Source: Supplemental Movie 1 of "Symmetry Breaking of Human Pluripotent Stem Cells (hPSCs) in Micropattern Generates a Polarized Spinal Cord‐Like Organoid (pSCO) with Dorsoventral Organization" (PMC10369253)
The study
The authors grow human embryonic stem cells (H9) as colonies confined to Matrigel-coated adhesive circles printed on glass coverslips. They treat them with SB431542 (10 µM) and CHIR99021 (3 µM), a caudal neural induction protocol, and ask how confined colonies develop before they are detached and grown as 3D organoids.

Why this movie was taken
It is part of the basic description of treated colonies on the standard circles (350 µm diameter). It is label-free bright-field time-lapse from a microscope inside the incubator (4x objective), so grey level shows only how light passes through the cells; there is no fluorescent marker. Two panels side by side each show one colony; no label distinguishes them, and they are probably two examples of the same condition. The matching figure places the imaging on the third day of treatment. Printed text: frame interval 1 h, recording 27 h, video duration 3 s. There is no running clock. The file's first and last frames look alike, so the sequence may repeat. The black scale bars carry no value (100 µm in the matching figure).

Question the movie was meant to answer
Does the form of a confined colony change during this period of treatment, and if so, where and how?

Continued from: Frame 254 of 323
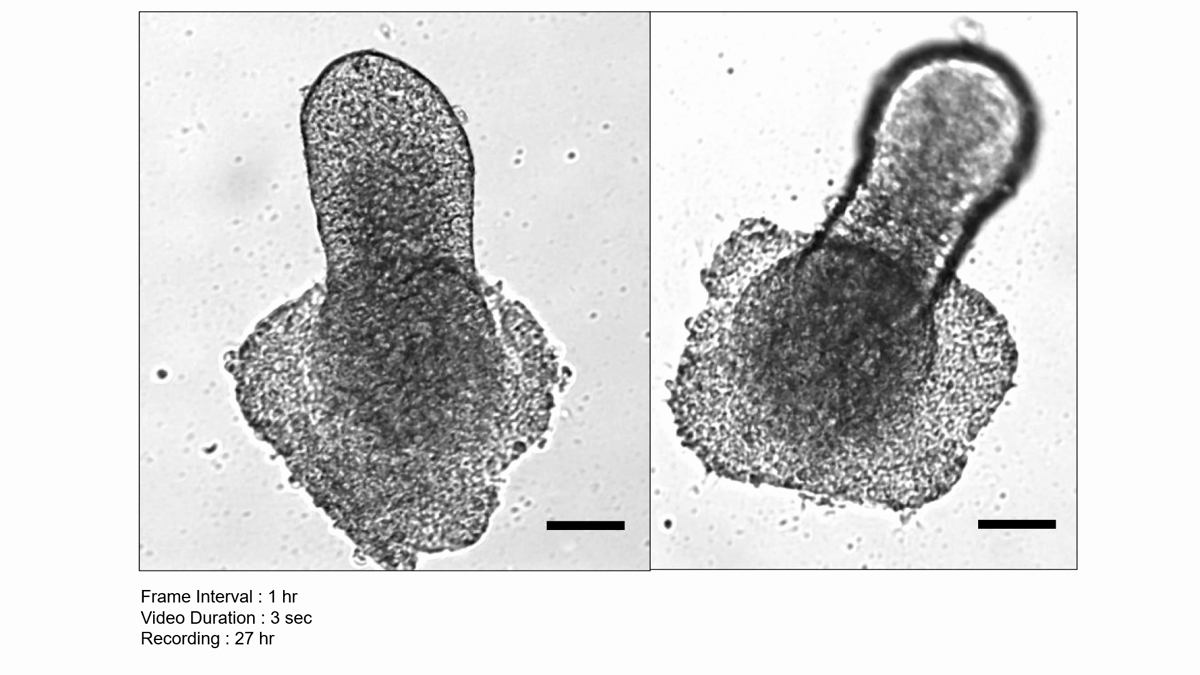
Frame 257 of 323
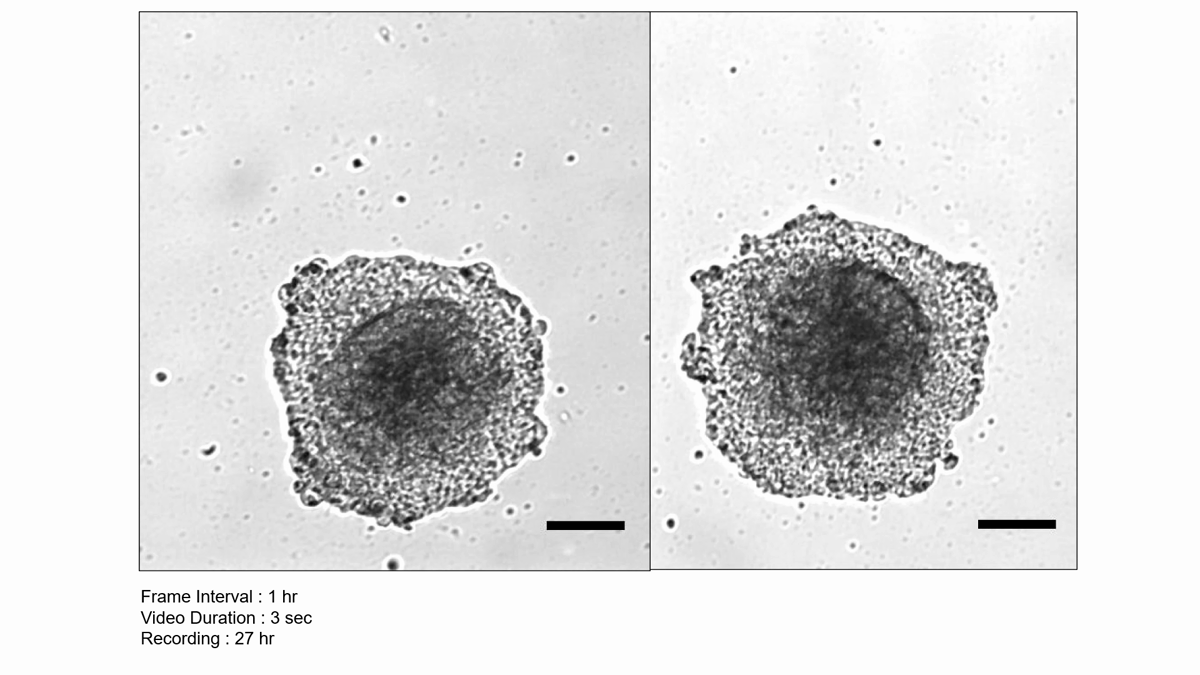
The colonies have not retracted their folds: playback has returned to the start, since both fold and spread rim vanish together in a single step, restoring exactly the state seen at frame 172. The interval therefore contains no biological change of its own, but it puts the two ends of the recording side by side.

Comparing them shows what 27 hours achieve. Each colony begins as a compact sheet, about 355 µm across on the left and 390 µm on the right, and ends with a fold reaching about 265 µm beyond its starting edge, if the bar is 100 µm. The projected area grows about 1.7-fold and 1.6-fold, an increase that roughly one round of division could supply; the fold's shape needs directed movement as well. The dense arc already lies on the side where each fold later emerges, so asymmetry precedes outgrowth, perhaps as a local step or weaker adhesion.

The left rim also ends about 85 µm wider than it began, and its margin opposite the fold has extended by at least 40 µm; the right rim gains less, about 50 µm. "Anchored" therefore understates the margin: its cells probably spread past the island or overhang it while central tissue supplies the fold.

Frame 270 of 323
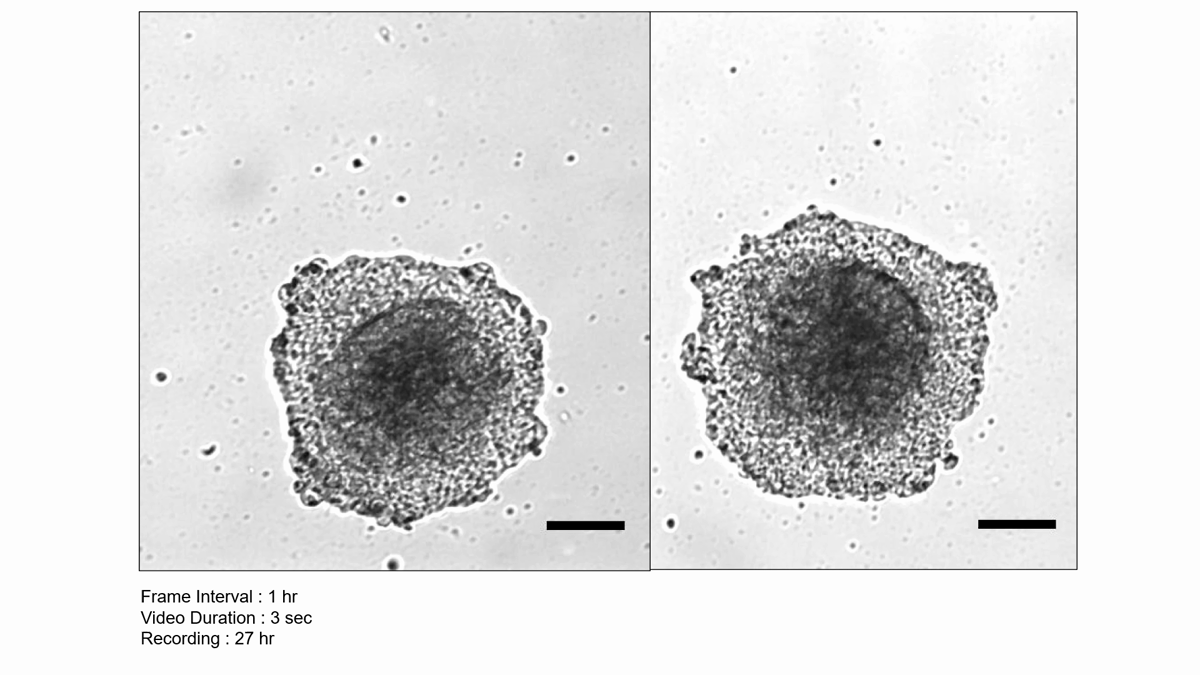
Neither colony changes, and this stillness is almost certainly a held first image rather than a pause in the tissue. Every rounded cell at the margins, the dense arc inside each centre and even the loose particles on the glass match exactly. At the earlier playback rate, this interval would span about four hours, long enough for living marginal cells to shift and loose debris to drift. It therefore says nothing about whether the colonies rest before folding begins, and no lag phase should be read into it.

The hold supports my last note's view that playback returned to the start and the folds did not retract. What remains informative is the starting anatomy: before any outgrowth, each compact sheet already has a denser centre with a sharp edge on the side that later folds. That asymmetry may bias where the tissue bends, but the movie cannot show what set it up.

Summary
Each colony is a cohesive sheet of human stem cells on a Matrigel island. SB431542 blocks Activin/Nodal signalling and CHIR99021 activates the Wnt pathway, which is known to direct cells toward caudal neural fates. The recording runs from frame 172 (0 h) to 254 (27 h), one hourly image per three frames; lengths assume a 100 µm bar.

At 0 h (172) both colonies are compact, with a dense centre bounded by an arc on one side. Within an hour the darkest core is lost, perhaps as overlying dead cells wash off. By 12 h (209) the centre has bulged over the arc side as a smooth-edged dome. By 22 h (239) the dome is a finger-like fold beyond the margin. By 26 h (251) its tip lies roughly 240 µm beyond the starting edge. The right fold has a bulbous, defocused head, consistent with rising off the glass.

Crowded central cells probably slide or rearrange into the fold while attached, slowly spreading margins hold its base. Division could supply the gain in area but not the shape. Contractility and fluid pressure may help but remain unseen. The return to a disc is playback restarting.

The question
Yes: confined colonies change form strongly, and the fold arises on one side only. The dense centre, bordered by an arc (172), becomes a steep-edged dome (209), which crosses the margin and elongates (239, 251) while the rest of the colony stays flat on the glass and spreads.

The movie clearly shows where and when this happens in two colonies. It answers how only partly. The smooth outline favours coherent epithelial bending over loose piling, and surface knobs mostly travelling with the tip favour lengthening near the base. Caudal neural progenitors elsewhere adhere strongly and move collectively under Wnt signalling (PMC7562945), which fits. Bright-field cannot show a lumen, cell fate, height or force. The study's fixed 3D views help: a flat sheet on day 1, a low central mound on day 2, and on day 3 a finger rising obliquely over a flat base, with one unnamed stain filling centre and finger and another marking the margin. Without untreated or unconfined colonies, neither treatment nor confinement can be named as the cause.

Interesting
First, the dense arc precedes the fold and lies on the side where it emerges. It could be an early weak or steep site, or reflect a shared bias such as medium flow. The folds point in broadly similar directions, but a one-off shift of the glass has the same size and a different direction in the two panels, hinting that they were rotated, so a shared direction is doubtful. The match with the arc is clear but the cause is uncertain. Test many colonies, rotated dishes and local laser cuts.

Second, the left fold stays about 190–210 µm wide while its tip speeds up from roughly 13 to 22 µm per hour (209–239 versus 239–251); the right goes from 13 to 29. Central tissue may be released through a fixed neck, or pressure may build. The study's ZO1 view of a day-3 colony shows many small foci in the base and no single large lined cavity standing out in the finger, which weakens inflation without excluding it. Track mosaic-labelled nuclei in 3D, puncture the fold, and inhibit myosin or division.

Third, the rims widen, by about 85 µm on the left and less on the right, lose rounded knots and gain fine spikes on the right (251). The left margin opposite the fold extends into a flat lobe. Marginal cells may be strengthening matrix grip, possibly as protrusive cells of a different state. I am fairly confident of the spreading, not the identity. Stain paxillin, E-cadherin, SOX2 and TBXT.

